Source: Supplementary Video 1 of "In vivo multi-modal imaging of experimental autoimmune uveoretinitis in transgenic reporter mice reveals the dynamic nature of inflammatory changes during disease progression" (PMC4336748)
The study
The authors induce experimental autoimmune uveoretinitis (EAU), a model of human posterior uveitis, by immunizing mice with the retinal peptide IRBP 1–20 in complete Freund's adjuvant plus pertussis toxin. They examine the fundus of living, anaesthetised mice with a Micron III camera in brightfield, fluorescence and fluorescein angiography, at several time points.

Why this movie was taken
It is a short real-time recording of the fundus of a C57Bl/6J Cx3cr1 GFP/+ mouse during EAU; the day after immunization is not stated. In this line GFP marks Cx3cr1-expressing myeloid cells, including microglia. This is a single colour brightfield view through the dilated pupil, so GFP is not displayed as a separate channel. The retinal vessels, including veins, are in view, but nothing is labelled. The stated duration is 5 s at 20 frames per second; the file has 118 frames, so the exact timing is slightly uncertain. No scale bar or clock.

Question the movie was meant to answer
Can individual cells be seen in or around the retinal vessels of the living eye during EAU, and if so, where are they and how do they behave?

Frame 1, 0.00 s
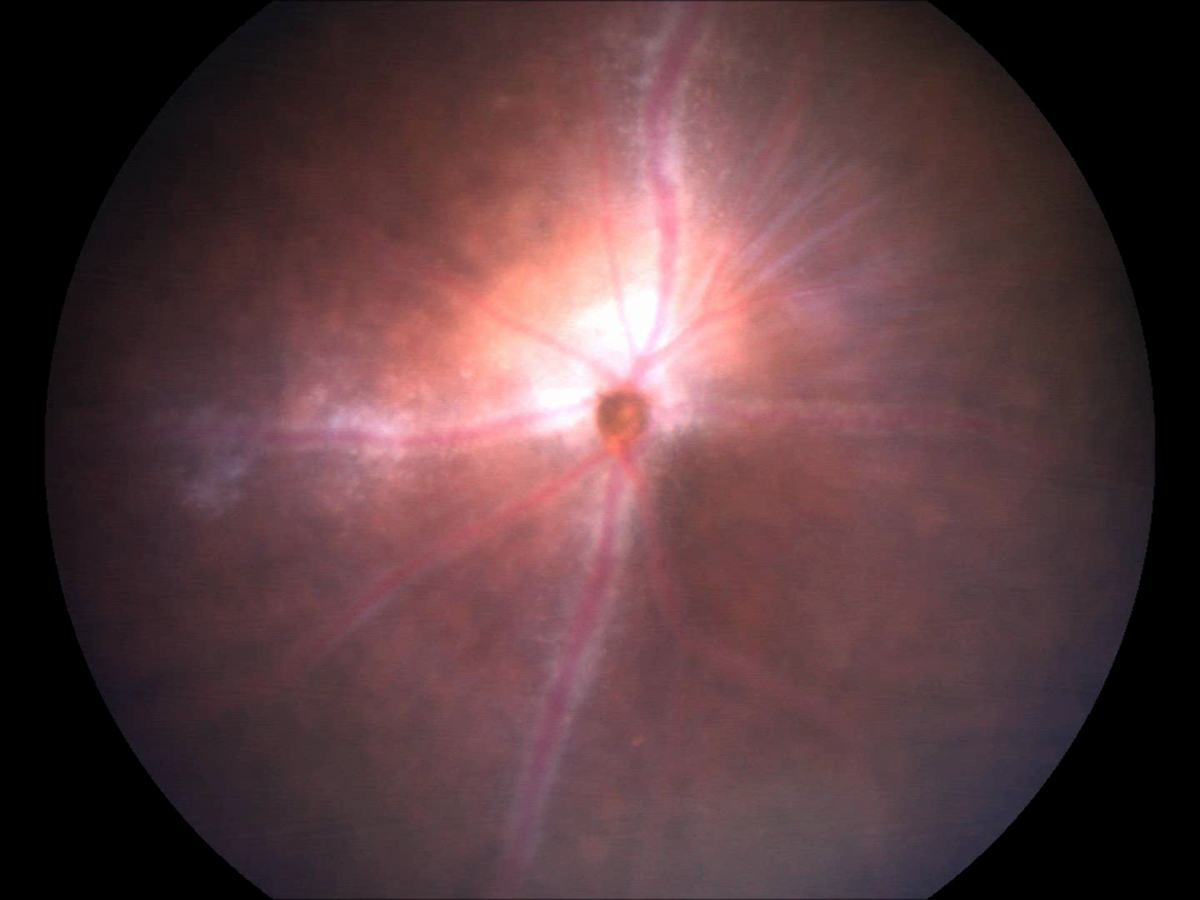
The inner retina is inflamed here, and the inflammation follows its larger vessels. Arteries and veins radiate from the optic disc, where ganglion-cell axons leave the eye; pale streaks fanning from one side of the disc are probably bundles of those axons. Normally, tight junctions between retinal endothelial cells form a blood-retina barrier, few leukocytes adhere, and the vessel margins look clean. In EAU, T cells primed against IRBP enter the retina and recruit monocytes and other myeloid cells. In other EAU work, P- and E-selectin rise mainly on retinal venules, which are the main exit site for leukocytes (PMC8745221).

That pattern fits this eye. Hazy, pale margins flank the broad vessels, probably veins, while several narrower vessels, probably arteries, look nearly bare. One broad vessel runs into a cloudy patch of tissue far from the disc, suggesting infiltrate or oedema around it. The pale margins are probably crowded leukocytes with some leaked fluid. A still frame cannot say whether those cells line the inside of the vein wall, surround it, or both, and reflected light alone cannot identify them or show Cx3cr1-GFP. The blood columns look continuous, with no obvious occlusion. The recording can now test whether single cells become visible, and whether they flow, roll or stay put.

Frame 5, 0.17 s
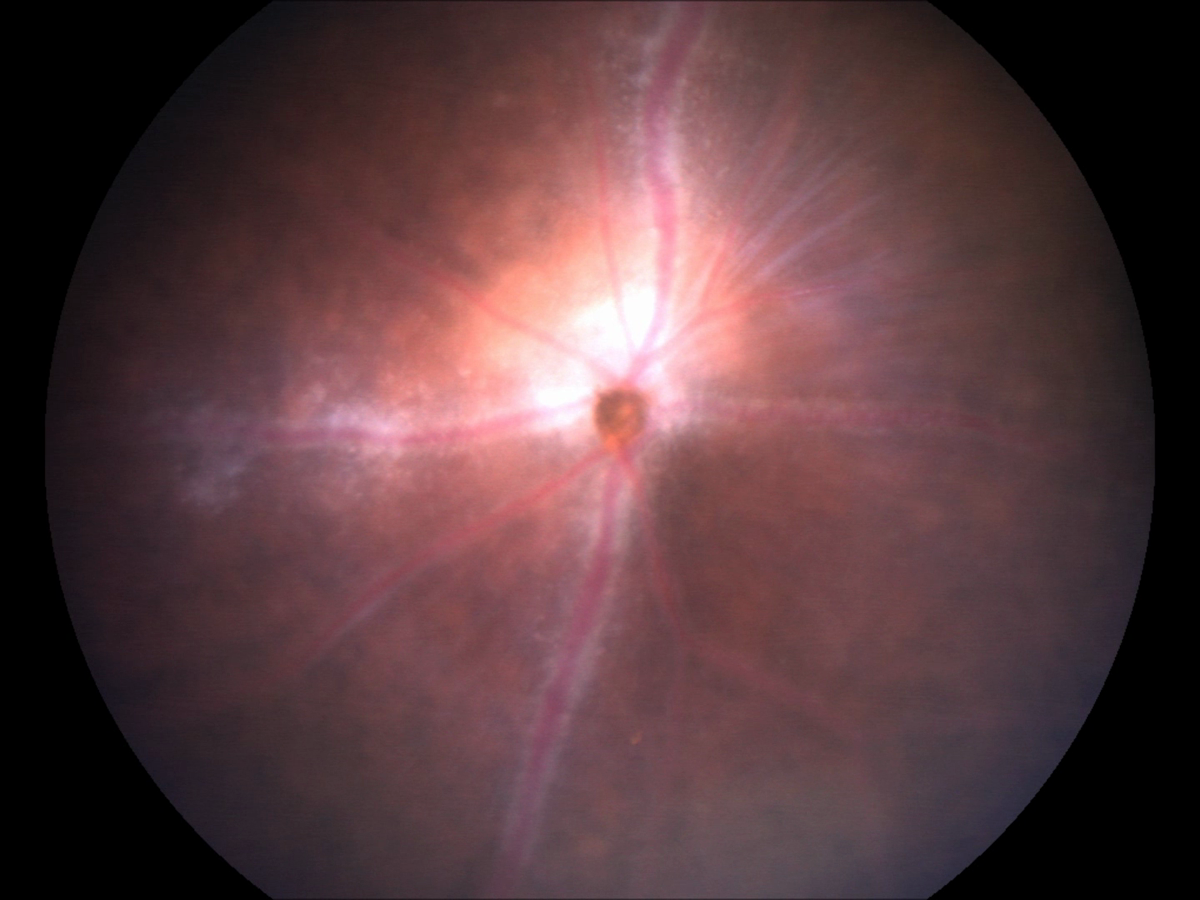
The inflamed retina keeps its overall form over this sixth of a second. The pale, grainy margins of the veins and the distant cloudy patch are still there, and no separate cell can be followed in so short a time. The margins above and below the disc look finely grained rather than smooth, as expected if single leukocytes or small clusters crowd the vein wall, though clumped protein or roughened tissue could scatter light the same way. In other venules, a rolling leukocyte typically covers only a few micrometres in this time, less than its own width, while free-flowing blood cells move too fast to follow at this frame rate. So this interval cannot separate arrested from rolling cells.

The narrow, probable arteries are less constant. Those running up and to the left and up and to the right of the disc stand out more strongly at about 0.09 s and then soften again by 0.17 s, while the large veins barely change. A pressure pulse that briefly alters arterial filling would do this, but so could a small movement of the eye, and one such change is not a rhythm.

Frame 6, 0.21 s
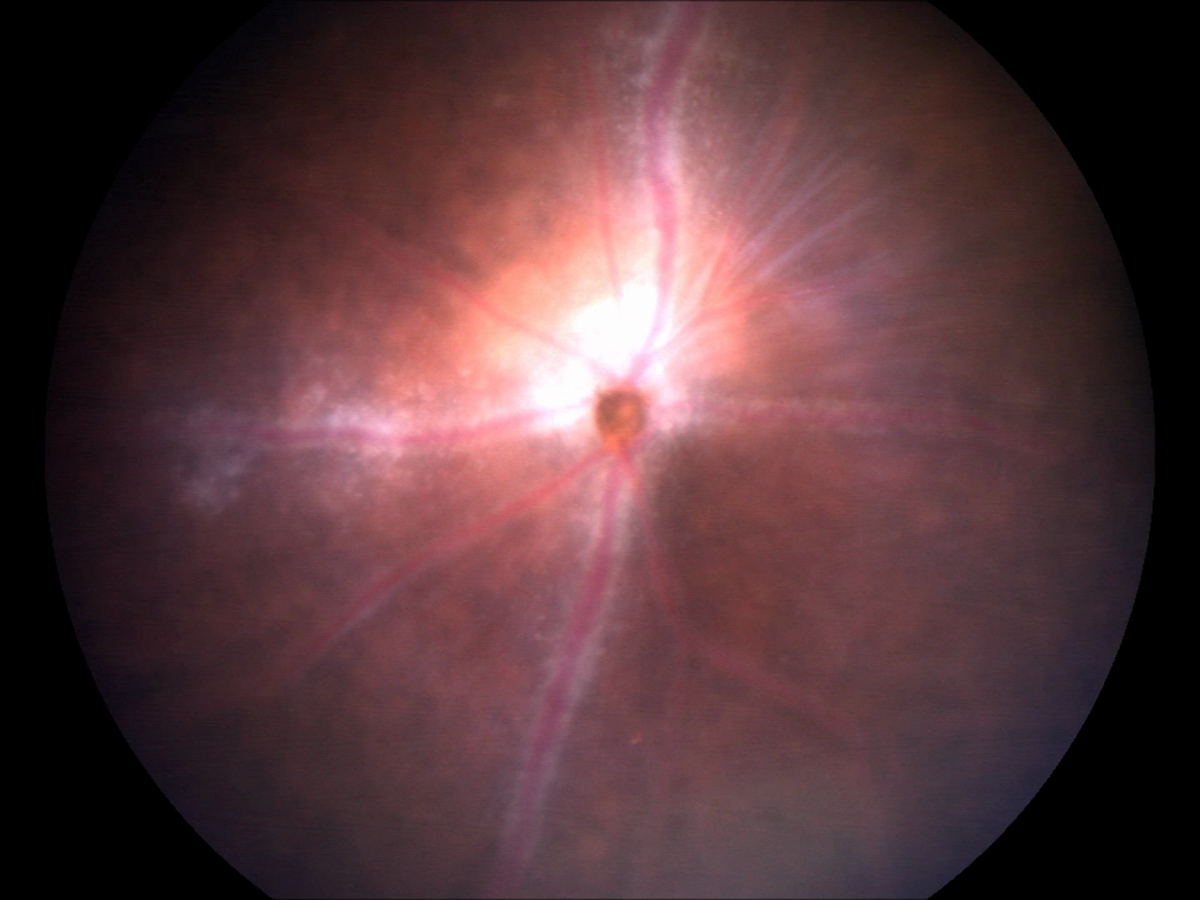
The inflamed retina shows no resolvable biological change over this single frame step. The perivenous margins, their fine grain and the cloudy patch around the distant vein all keep their form, and no separate cell can be followed inside a vein or along its wall. That is expected: about 0.04 s is only a fraction of a heartbeat in an anaesthetised mouse, and far too short for a leukocyte to roll a visible distance or cross the endothelium, or for oedema to spread.

One narrow vessel, probably an artery, seems to lose its stretch nearest the disc. The brightness and contrast of the whole picture change at this step, and the saturated glare beside the disc doubles in area and covers that stretch, so this is not evidence of constriction, lost perfusion or new infiltrate. Two other probable arteries fade only slightly, continuing the softening seen since 0.09 s. The broad veins still carry continuous blood columns, but blood flow itself cannot be seen here. Whether the grains are arrested or rolling leukocytes remains open.

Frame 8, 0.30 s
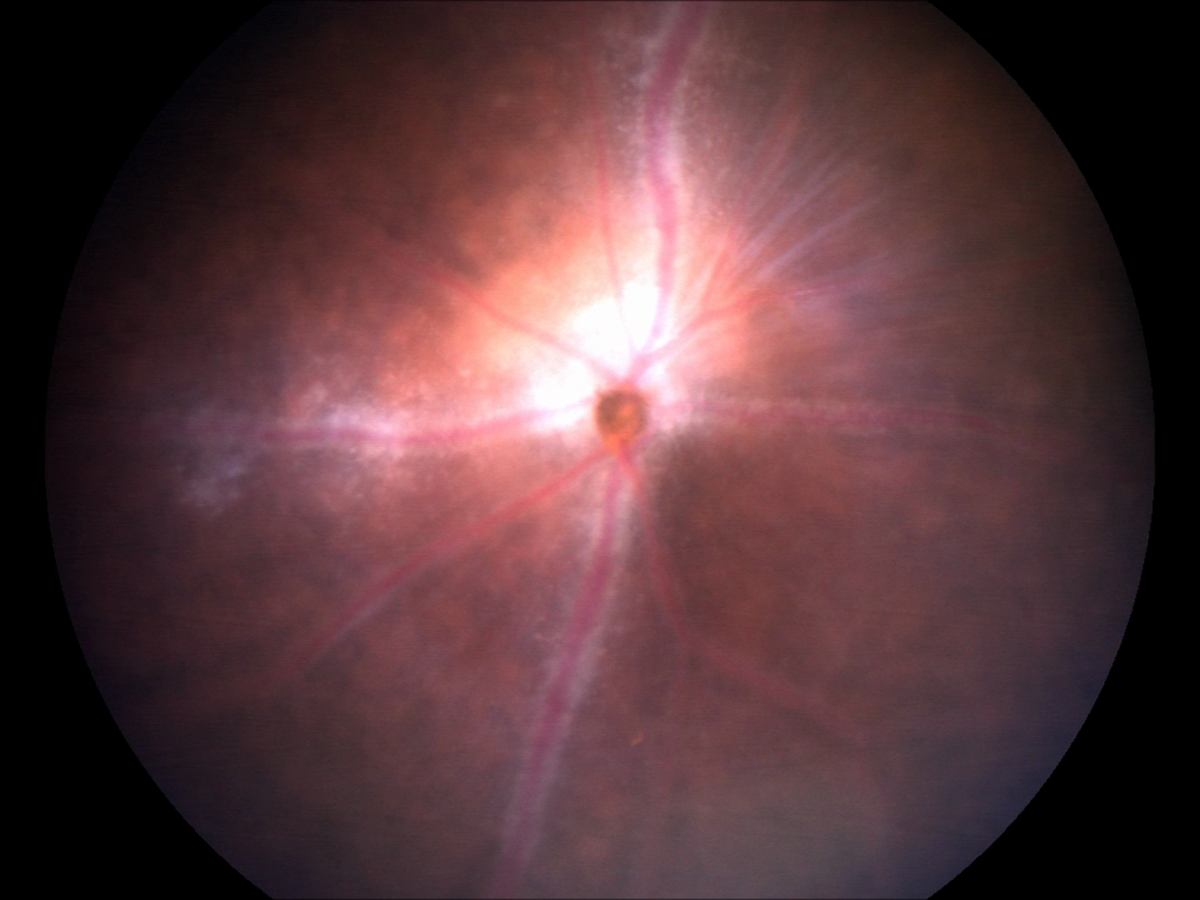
The narrow, probable arteries become distinct again. Those running up and to the left and up and to the right of the disc regain their strength within the last frame step, having been faint at 0.21 and 0.26 s, and the one that seemed to vanish beside the disc begins to reappear through the glare. Its earlier loss was therefore not lasting occlusion. The brightness and contrast of the whole picture stay altered throughout this interval, so they cannot explain the sudden return of the arteries, and the large veins do not share it.

A heartbeat is a reasonable explanation: each pressure wave slightly distends the arteries and alters red-cell flow and light absorption, while veins pulse less. The arteries were last strong at about 0.09 s, which makes the gap about 0.2 s. Mice under ketamine and xylazine average about 310 to 330 beats per minute, or one beat in a little under 0.2 s (PMC13104790), so this is compatible. The rhythm still needs to repeat.

The pale venous margins and the distant cloudy patch keep their form, and no individual cell can be followed over 0.09 s.

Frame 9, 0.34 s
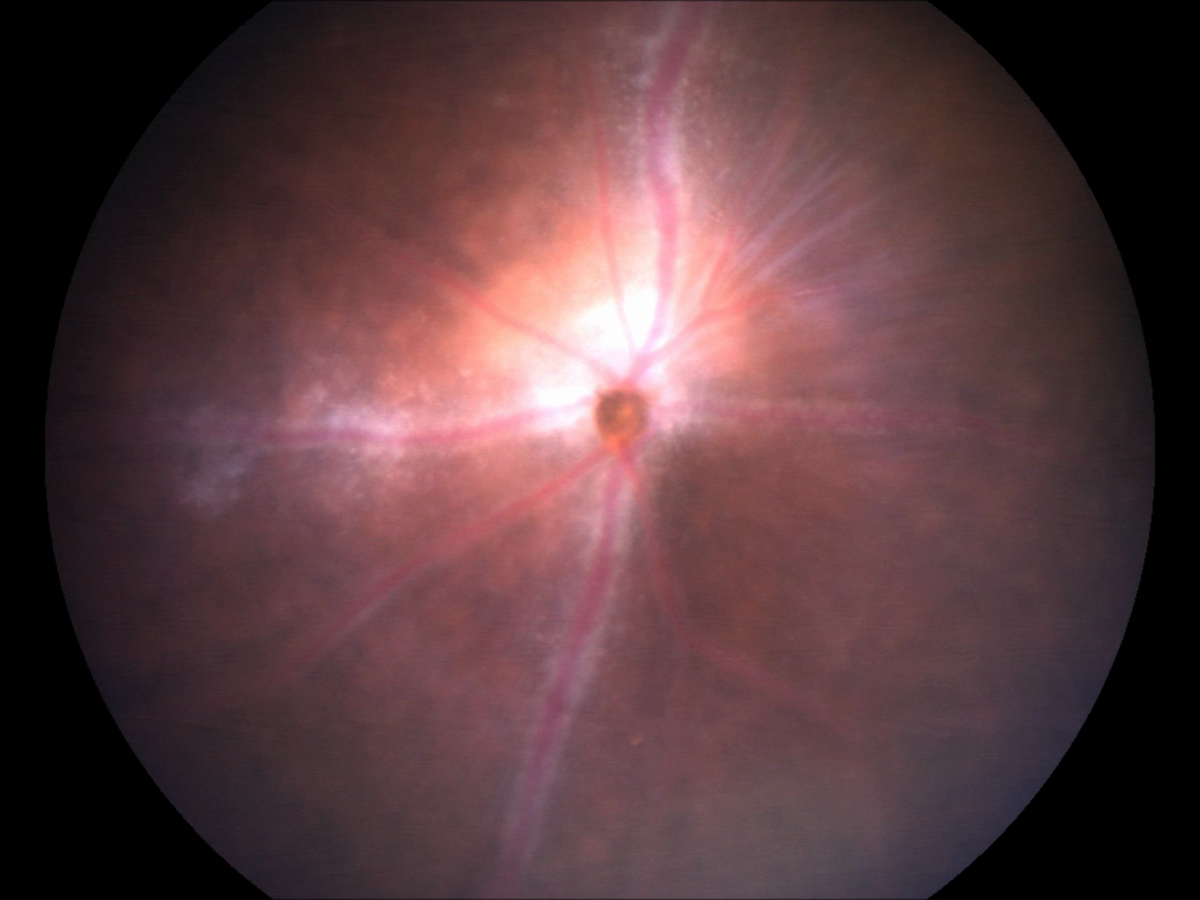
The inflamed retina holds its state over this single frame step. The brightness and contrast of the whole picture return to their earlier level, the glare beside the disc shrinks, and the artery crossing it becomes clear again. The same return makes every vessel stand out a little less, veins included, and this explains why the far end of the right vessel and the outer end of the artery up and to the left of the disc look fainter. It says nothing about blood flow.

Nearer the disc, the probable arteries up and to the left and up and to the right remain strong after their recovery at 0.30 s, so the heartbeat reading stands as before, still waiting for a repeat.

The pale venous margins, their grains and the cloudy patch keep their form. A rolling leukocyte would move much less than its own width in 0.04 s, so this step cannot distinguish arrested from rolling cells, and no single cell can be followed.

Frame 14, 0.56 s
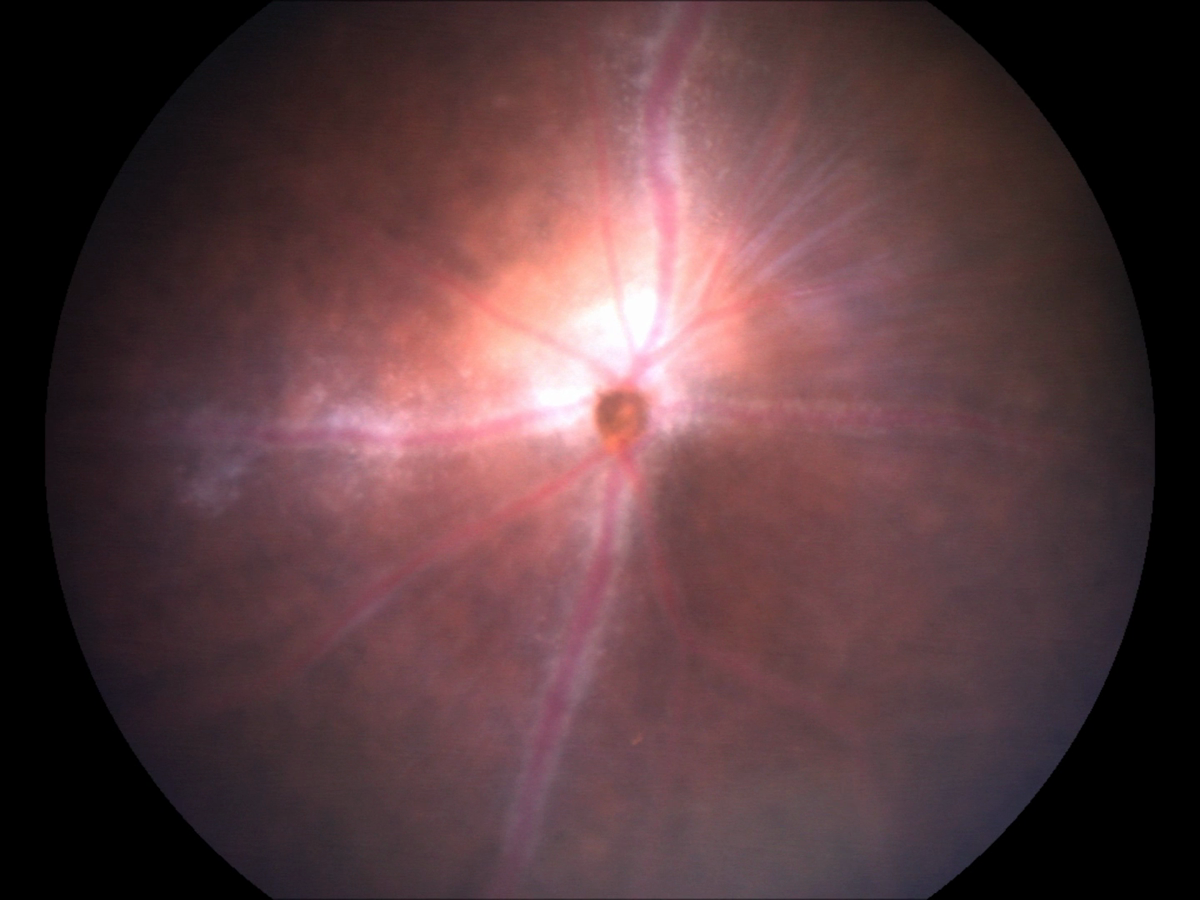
The inflamed veins now give the first hint of moving cells. Over this fifth of a second the fine pale grains in the margins of the veins shift slightly along the vessel toward the disc, by about a tenth of the width of the blood column, while the tissue between vessels stays put. Venous blood drains toward the disc, so this is the direction expected of leukocytes rolling along the endothelium. The shift is small and no single cell can be followed with confidence yet, so it needs a longer interval. The distant cloudy patch keeps its outline.

The probable arteries pass through another fade and recovery. Those up and to the left and up and to the right of the disc are faint at about 0.51 s and strong again by 0.56 s, as is the one crossing the glare, whereas the large veins barely change. The previous faint phase was near 0.24 s, about a quarter of a second earlier. A repeat at that interval strengthens the heartbeat reading, and the return is much quicker than the fade, as in an arterial pressure wave.

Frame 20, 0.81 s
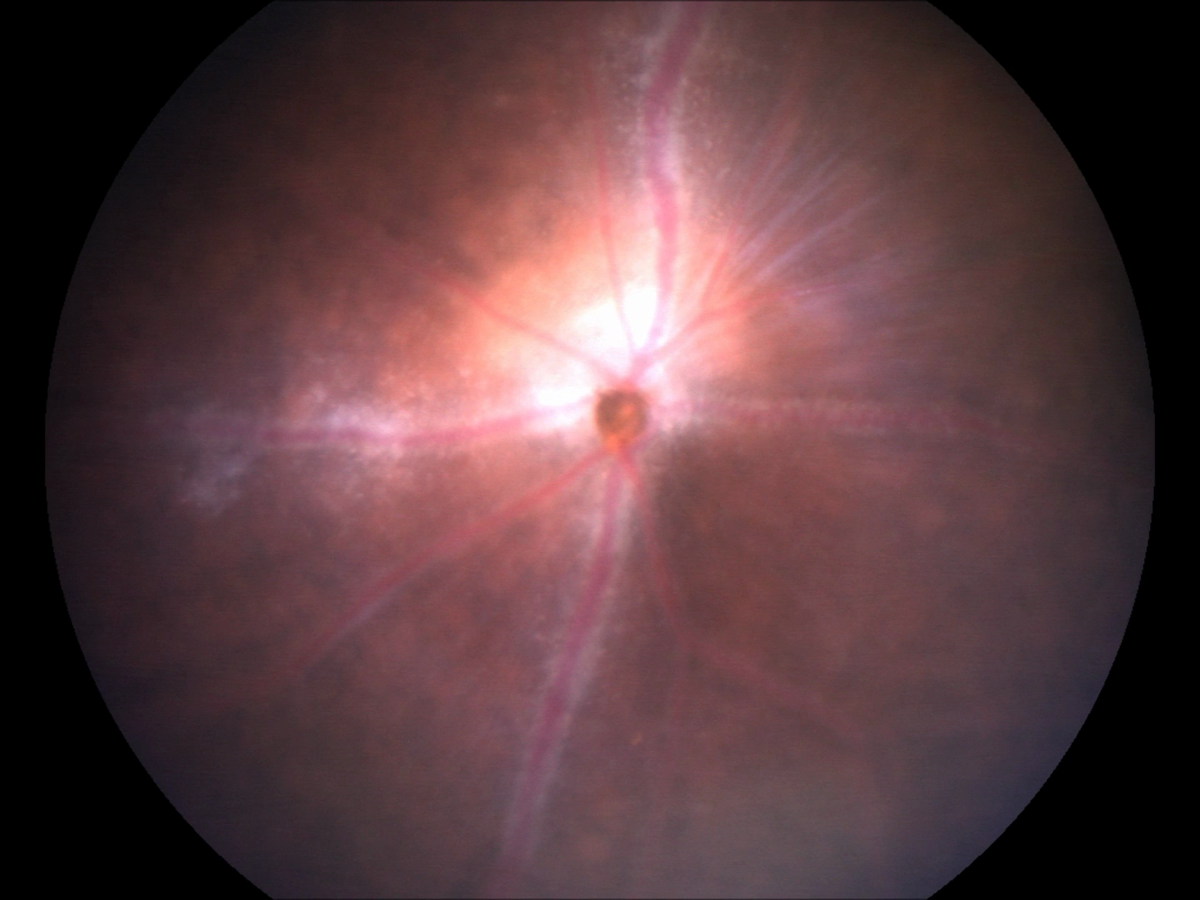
Leukocytes probably roll along the walls of the inflamed veins. The pale grains in the venous margins above, below, left and right of the disc move again toward the disc, by about a fifth of the blood column's width in this quarter-second. They move in four different directions that share only the course of venous blood, and the retina between the vessels does not follow them, so eye movement cannot produce this. The speed is far below that of free-flowing blood, which suggests cells held back by short-lived bonds to the endothelium. In EAU those bonds are mainly between leukocyte PSGL-1 and endothelial P- and E-selectin (PMC8745221). The cloudy patch around the distant vein keeps its outline.

The probable arteries fade near 0.75 s and are strong again at 0.81 s, the third faint phase in a row at a spacing of about a quarter of a second. A heartbeat near 240 per minute would produce that. The vein to the right of the disc is slightly fainter, a small change that does not affect this reading.

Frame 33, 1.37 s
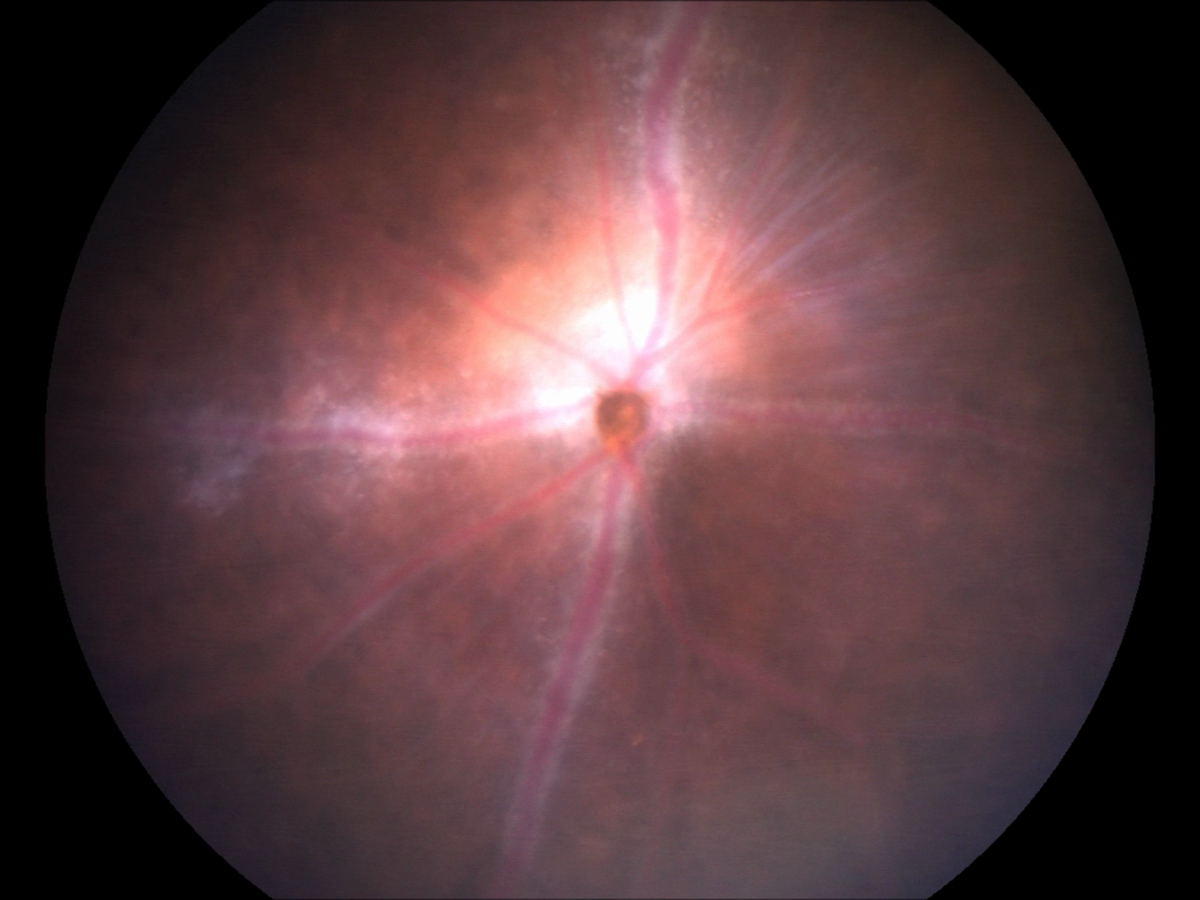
Rolling leukocytes are now clear in the inflamed veins. Over this half-second, pale specks in all the large veins travel toward the disc, by up to about half the width of the blood column in the vein above the disc. They lie along the pale margins and also across the blood column itself, as expected of cells rolling on the near wall of a tube seen from above. No speck moves away from the disc, and neither the arteries nor the nearby tissue show such a stream. In endotoxin uveitis, leukocytes likewise roll along the major retinal veins but not the arteries (PMC2569143).

The pale margins are therefore not all perivascular cuff. Their inner part, up to about one column width from the vessel's midline, carries the moving cells and so lies inside the vein. Farther out the specks stay put, as extravasated cells or oedema would. The cloudy patch keeps its outline, and the blood columns remain continuous.

The probable arteries fade near 0.98 and 1.26 s and recover each time, keeping to about four beats a second.

